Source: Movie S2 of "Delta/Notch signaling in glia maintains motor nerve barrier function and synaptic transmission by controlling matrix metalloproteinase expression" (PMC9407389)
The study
The authors use cell type-specific RNAi in third-instar Drosophila larvae to ask what the ligand Delta does in subperineurial glia (SPG), the glial layer whose septate junctions seal peripheral motor nerves. One role of this seal is to isolate axons from the high potassium of the larval hemolymph.

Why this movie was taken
It is the knockdown half of a pair; Movie S1 is the control (mCherry RNAi). Here the genotype is moody-GAL4/UAS-Delta RNAi, so Delta is knocked down in SPG. The larva was dissected in low-potassium HL3 saline, which was immediately replaced with high-potassium HL3. A single greyscale view shows the whole dissected larval preparation; no fluorescent marker is stated. Images were captured at about 2.3 frames per second for 2 min; no clock or scale bar is given.

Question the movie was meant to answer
How do the body-wall muscles of this larva move over time in high-potassium saline, in speed and coordination?

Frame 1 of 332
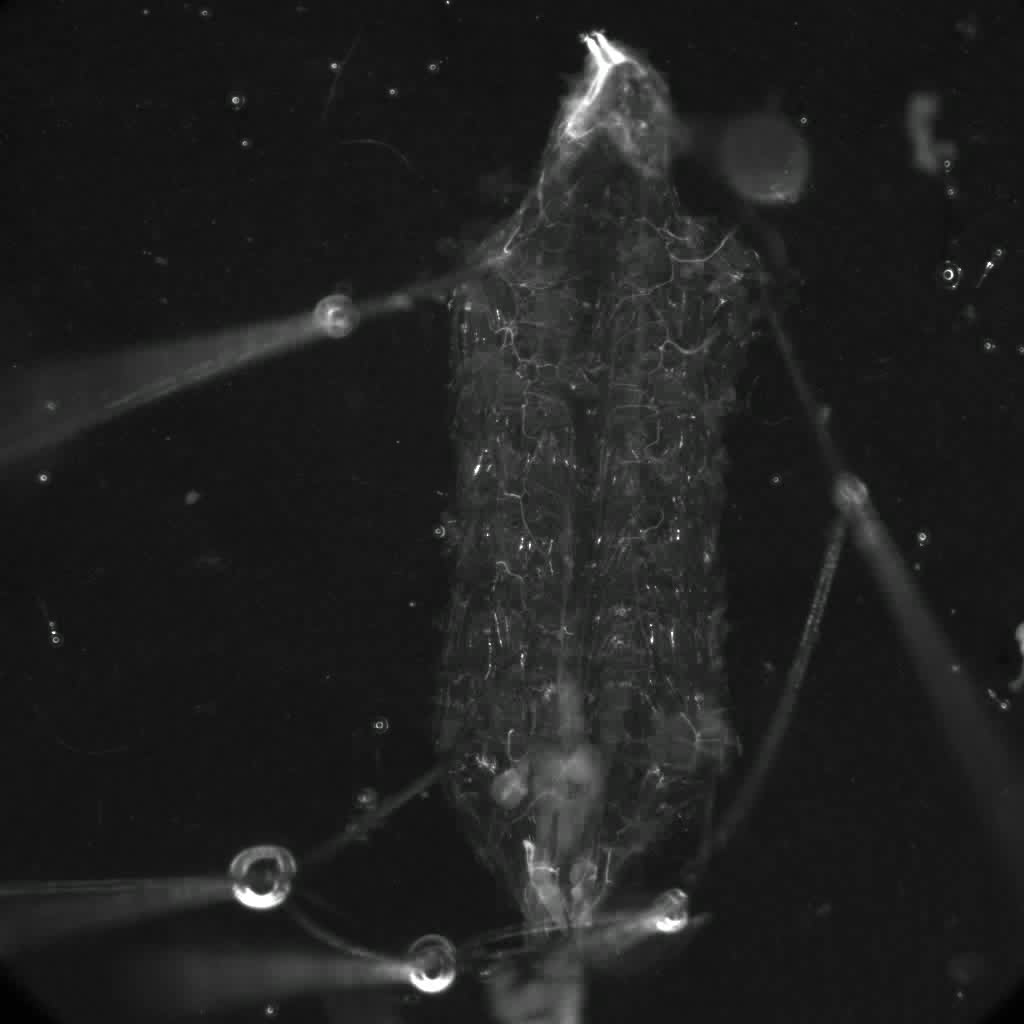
This is a third-instar larva opened as a fillet, its body wall pinned out so that the segmental muscles face the saline. The ventral nerve cord normally drives these muscles through motor axons in segmental nerves, and its rhythm generators send contraction from segment to segment as a peristaltic wave. The pale lobes and tapering midline tissue near one end are probably the brain and cord. If so, that end is anterior, and the bright paired prongs opposite are probably the posterior spiracles.

Subperineurial glia wrap each nerve, and their septate junctions keep potassium-rich fluid off the axons. If knocking down Delta weakens the seal, external potassium should reach and depolarize the axons. They could first fire excessively, then fall silent as sodium channels inactivate. Potassium can also depolarize muscle directly, so the comparison with control matters.

The body wall now lies extended in repeating segments, with no obvious local bunching, and fine air-filled tracheae scatter light across it, providing landmarks for muscle movement. The glia and their junctions are not visible here, so movement must serve as an indirect readout. One frame cannot show whether the muscles are active, or whether the saline has been exchanged yet; this is the reference posture.

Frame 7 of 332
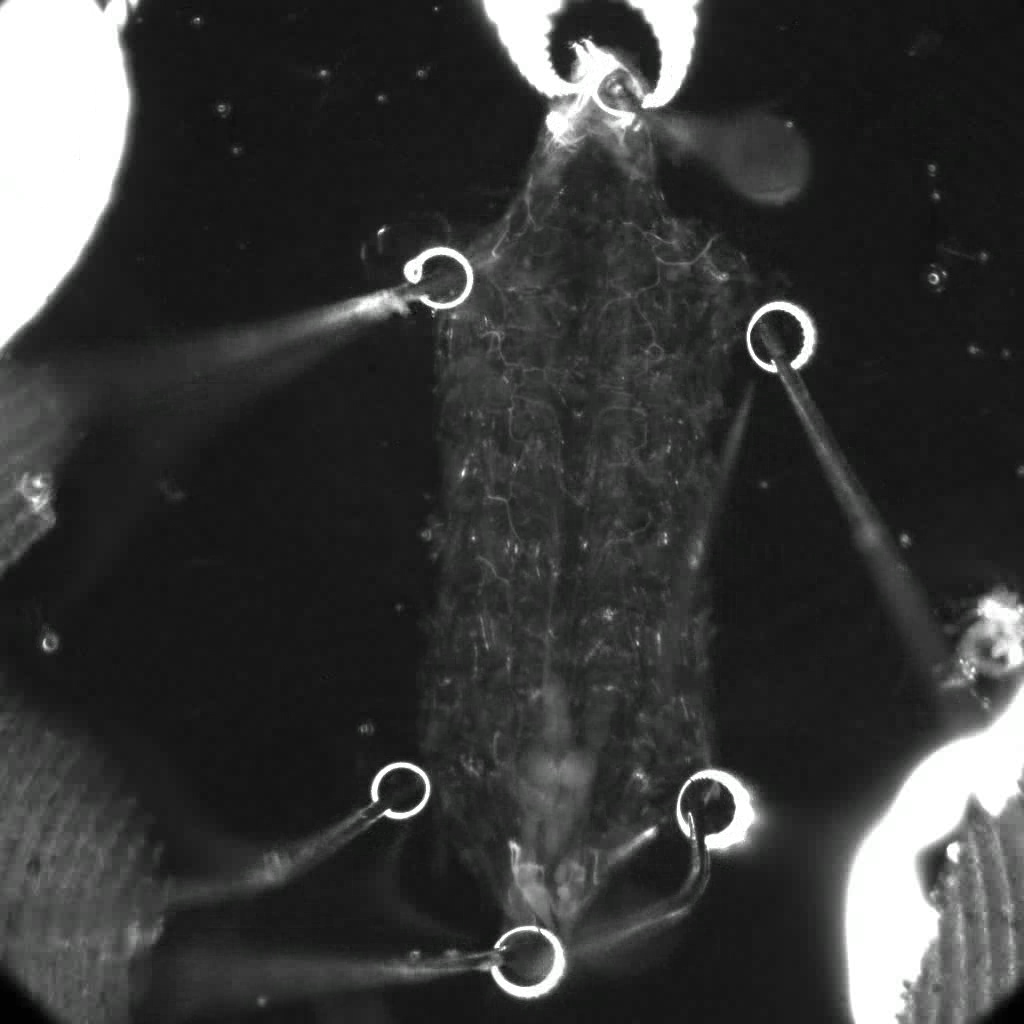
The neuromuscular system has probably not met high potassium yet. The saline is being drawn off around the fillet: over about 2.6 seconds, the rings where the pins break the fluid surface slide down toward the tissue, and dry-looking dish appears at the margins. The fluid leaving is most likely the low-potassium dissection saline, so axons and muscles should still be near their normal resting potentials.

The body-wall muscles show no clear contraction. The segments keep their spacing, and the tracheal landmarks shift together, along with loose particles in the dish, which points to fluid or optical displacement rather than shortening. The small lobe beside the brain is no longer distinct, probably because loose tissue moved as the fluid fell. This quiet spell is too short to show whether the cord's rhythm is active, so it says nothing yet about the glial seal.

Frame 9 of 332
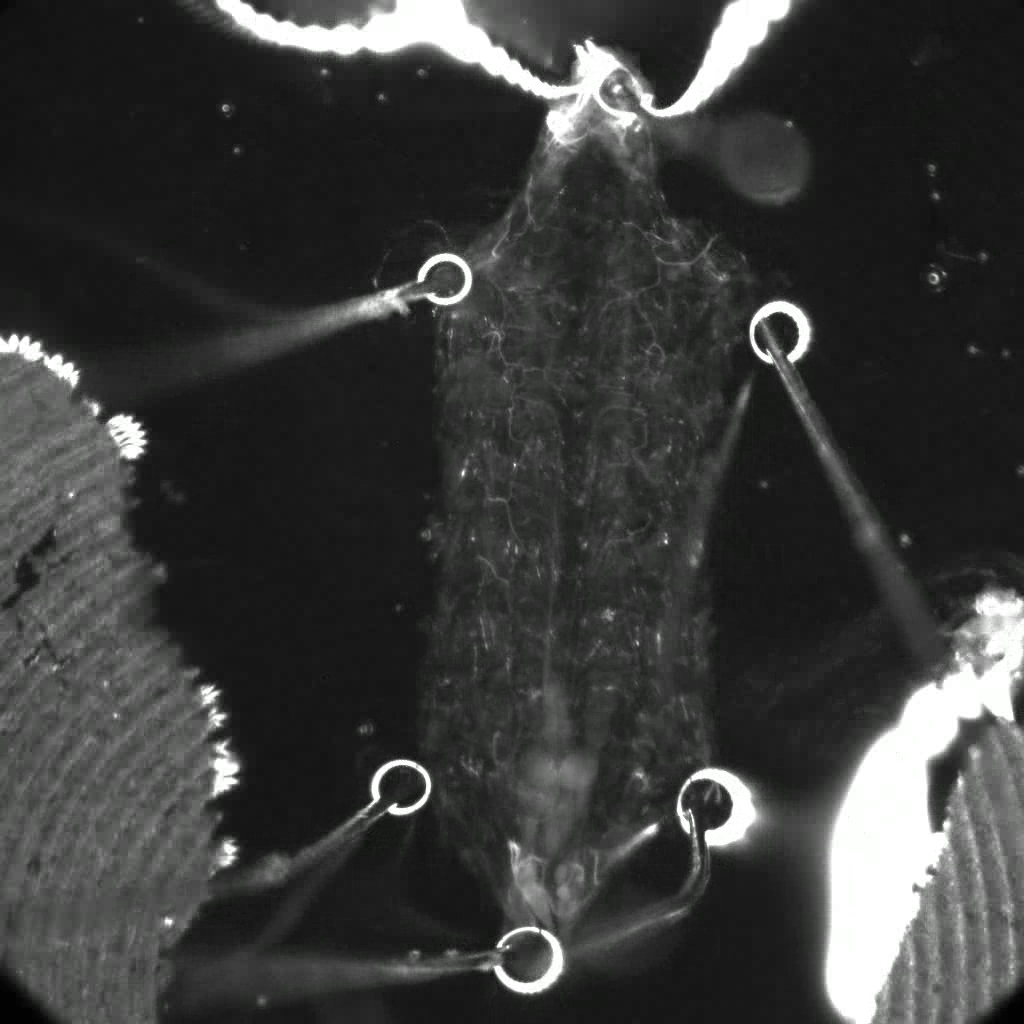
The neuromuscular system stays mechanically quiet while the saline continues to drain. Over roughly 0.9 seconds the body wall keeps its length and width, the segments keep their spacing, and the tracheal branches and the presumed brain and cord hold their positions. No muscle group shortens, and no wave starts at either end.

The remaining fluid is retreating toward the fillet, with more bare dish exposed on both sides and the fluid edge now drawn across the presumed posterior tip. The tissue still appears wet, so the axons and muscles are probably covered by leftover low-potassium saline and the glial seal has not yet been challenged. In other fillet preparations, peristaltic waves are often separated by pauses of several seconds, so this stillness fits an ordinary gap in the cord's rhythm and cannot be read as conduction block from Delta loss. It is useful mainly as a resting baseline before the potassium change.

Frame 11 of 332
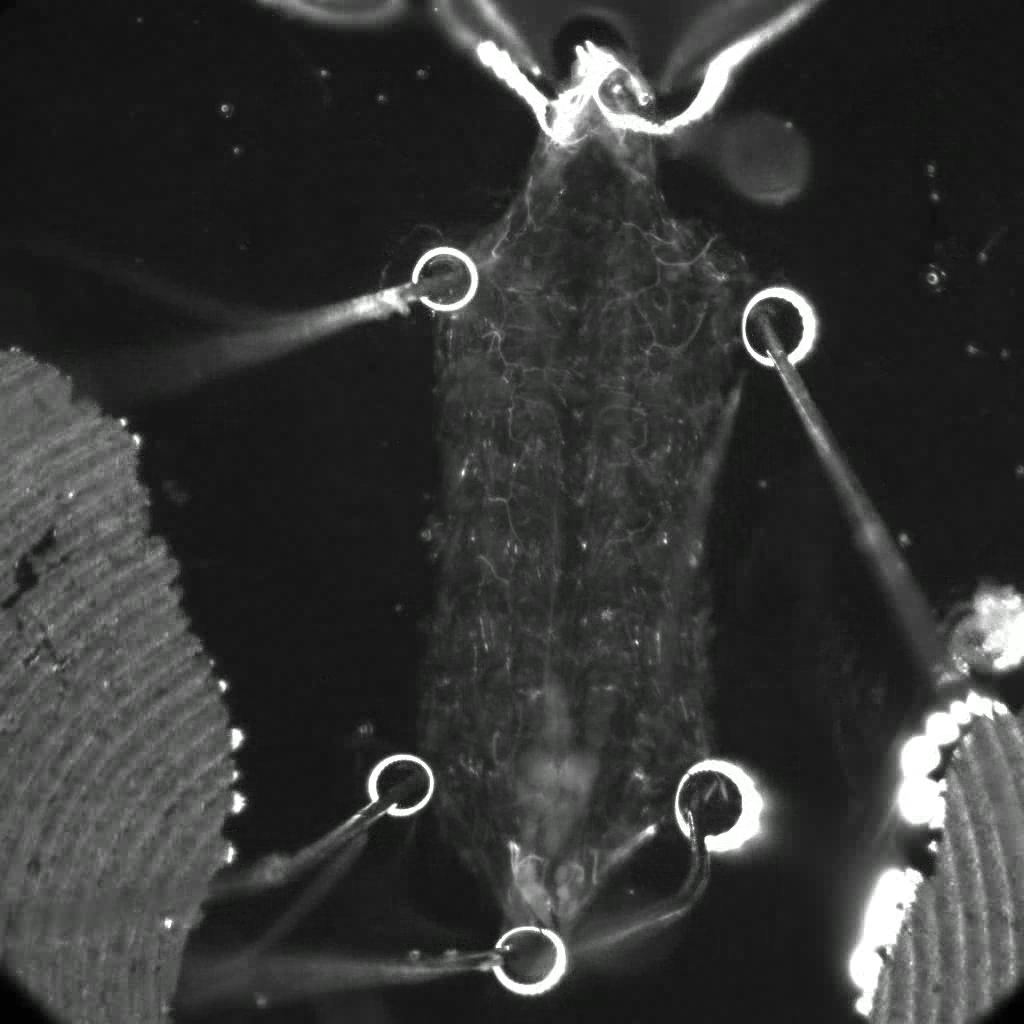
The body-wall muscles still show no contraction. Over about 0.9 seconds the brain and cord, the midline and the tracheal branches keep their spacing along the whole body, so no segment shortens and no wave starts. On the side near one of the posterior pins, the body margin and a curved tracheal branch look slightly different, but the fluid surface around that pin is changing shape too. With neighbouring segments unmoved, refraction is a likelier cause than muscle shortening.

The thin saline film is redistributing: its thick border beside the presumed anterior half shrinks, and the edge across the presumed posterior tip takes a new shape. This probably marks the end of draining, though the frames do not show whether high-potassium saline has begun to enter. There is also no sign of the excitation that sudden depolarization of axons or muscle might cause, so the glial seal remains untested as far as movement can reveal.

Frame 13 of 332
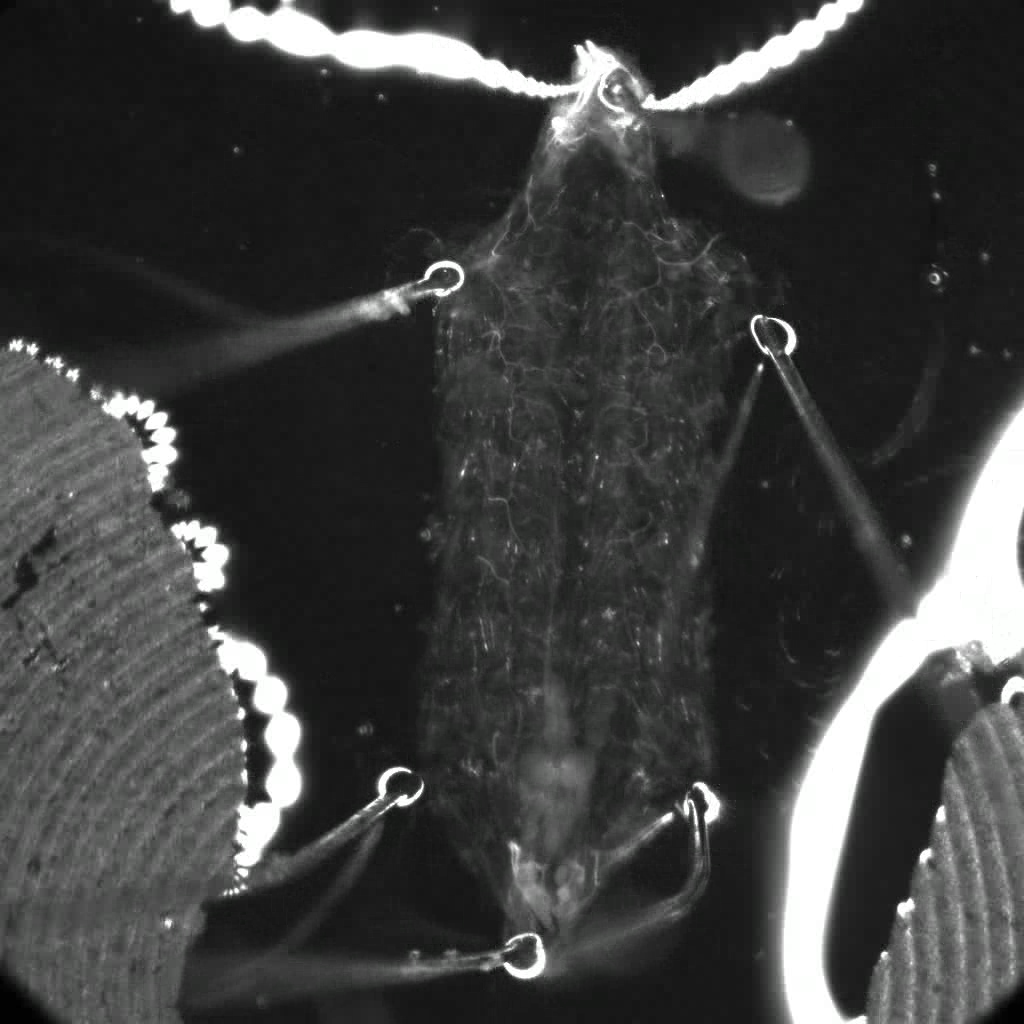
The neuromuscular system stays quiet while the thin saline film around it rearranges; there is no convincing sign that the potassium exchange has begun. Over about 0.9 seconds nothing much changes at first, then in the last frame the surface rings shrink and climb the pins, the fluid edge beside the body spreads a little over bare dish, and the edge draws back off the presumed posterior tip. The bare dish on both sides remains, so this is a small redistribution, probably of residual low-potassium saline, and not a general refill.

The body-wall muscles do not respond: segment spacing, tracheal branches and the presumed brain and cord stay in place. With little or no new potassium, axons and muscle would have no reason to depolarize, whatever the state of the Delta-depleted glia. The flap of body wall at the posterior pin looks clearer now that the fluid surface has moved, which supports refraction as the reason it looked different at frame 11.

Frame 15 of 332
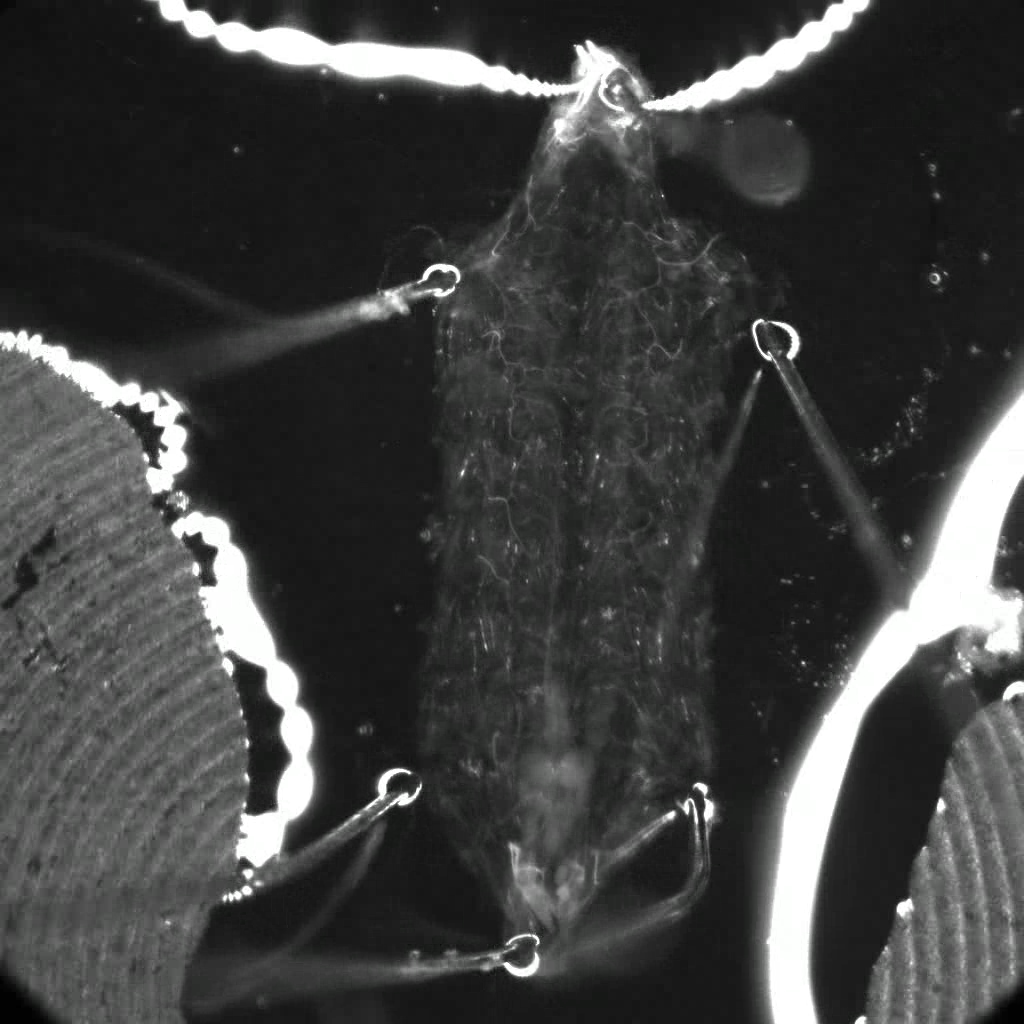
The body-wall muscles remain relaxed for another 0.9 seconds or so. Segment spacing, tracheal branches, the presumed brain and cord, and the spread posterior body wall all hold their positions, so neither a peristaltic wave nor a general contracture has begun. One slender tracheal branch in a posterior segment uncurls, most likely because the fluid film has just shifted over it, since its neighbours do not move.

The saline itself is settling. Particles beside the larva that were smeared into arcs by fast movement now resolve as separate specks, and the fluid margin draws back slightly on both sides. No new fluid arrives, so the tissue is probably still under residual low-potassium saline.

The stillness could reflect an ordinary pause in the cord's rhythm or weak drive to the muscles; it does not yet test whether the glial layer holds potassium out.

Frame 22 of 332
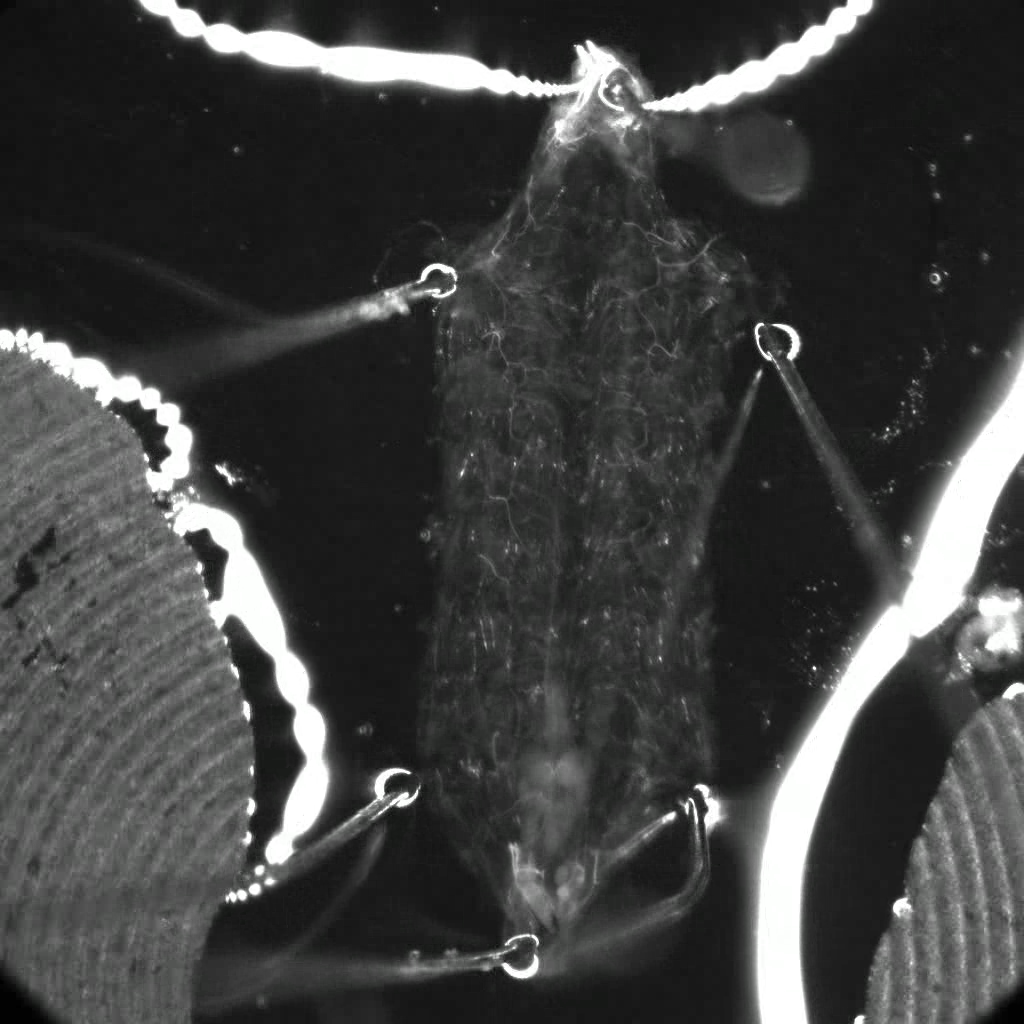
The neuromuscular system produces no wave or shortening for another 3 seconds or so. The body-wall muscles hold their length, with segment spacing, the main tracheal branches and the presumed brain and cord all in place. The one local exception is in the posterior half, where a cluster of fine tracheal glints builds up slowly beside the midline. Neighbouring segments do not follow, so a very weak local change in tone or the thinning film over the tracheae would explain it equally well. The quiet period now totals about 9 seconds, long but still plausible for a gap between motor bouts in a dissected larva.

The saline margin creeps slowly toward the larva on both sides, leaving more bare dish, so the high-potassium bath is not yet established.

If the bath is still mostly low potassium, motor axons would remain polarized whatever the state of the glial seal, and muscle would have no cause for contracture. The silence therefore cannot yet be attributed to Delta loss.

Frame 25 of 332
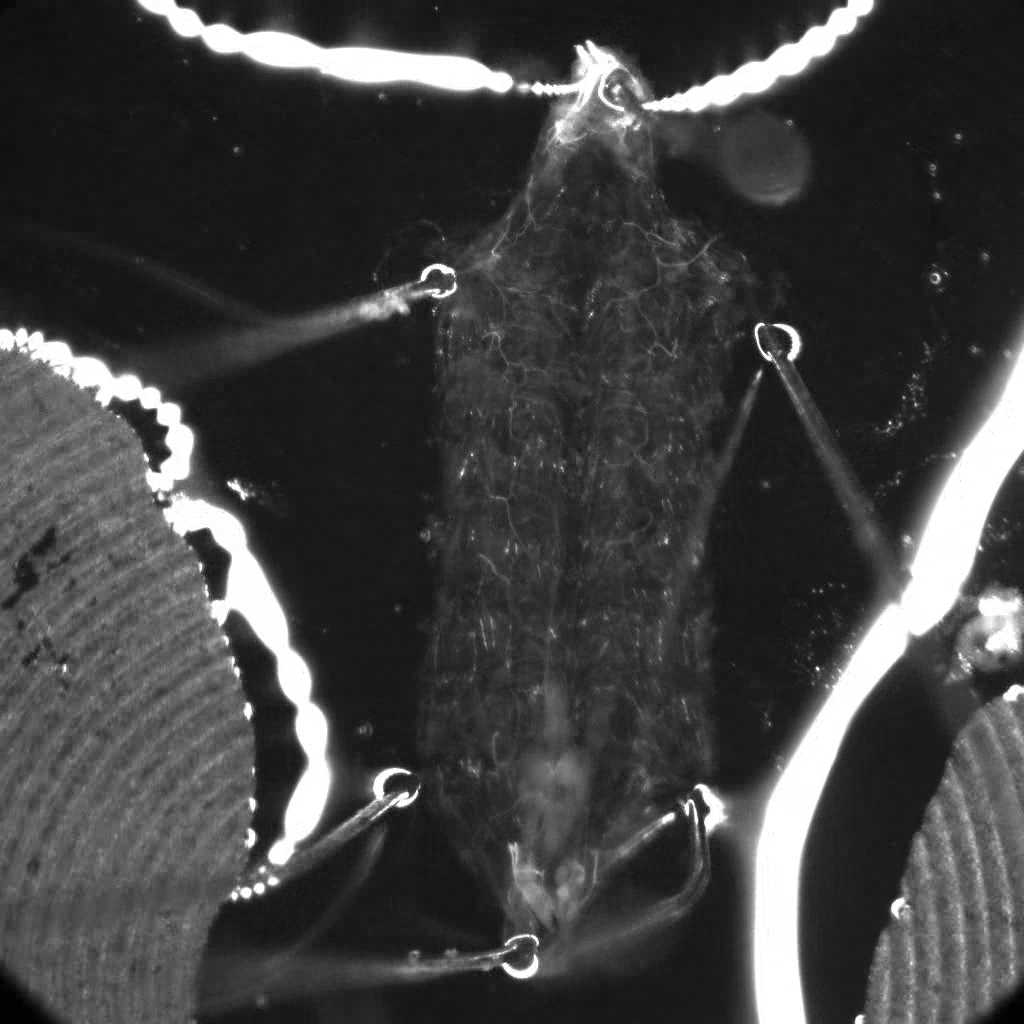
The neuromuscular system remains silent for another 1.3 seconds or so. The body-wall muscles neither twitch nor shorten, because the segmental bands, tracheal branches and the presumed brain and cord all keep their spacing, and the posterior flap stays spread. Faint differences in the mid-body texture do not come with any movement of neighbouring segments, so they do not count as contraction.

The saline margin shifts only slightly, still toward the larva on the side where it lies closest, and no new fluid visibly arrives. The tissue is therefore probably still waiting under a thin residual film for the main potassium exchange. Muscle membrane is directly exposed to the bath and could depolarize whether or not the glia seal the nerves, so the absence of contracture also fits a bath still low in potassium, without proving it. This interval extends the resting baseline and adds nothing yet about Delta's role in the glial barrier.

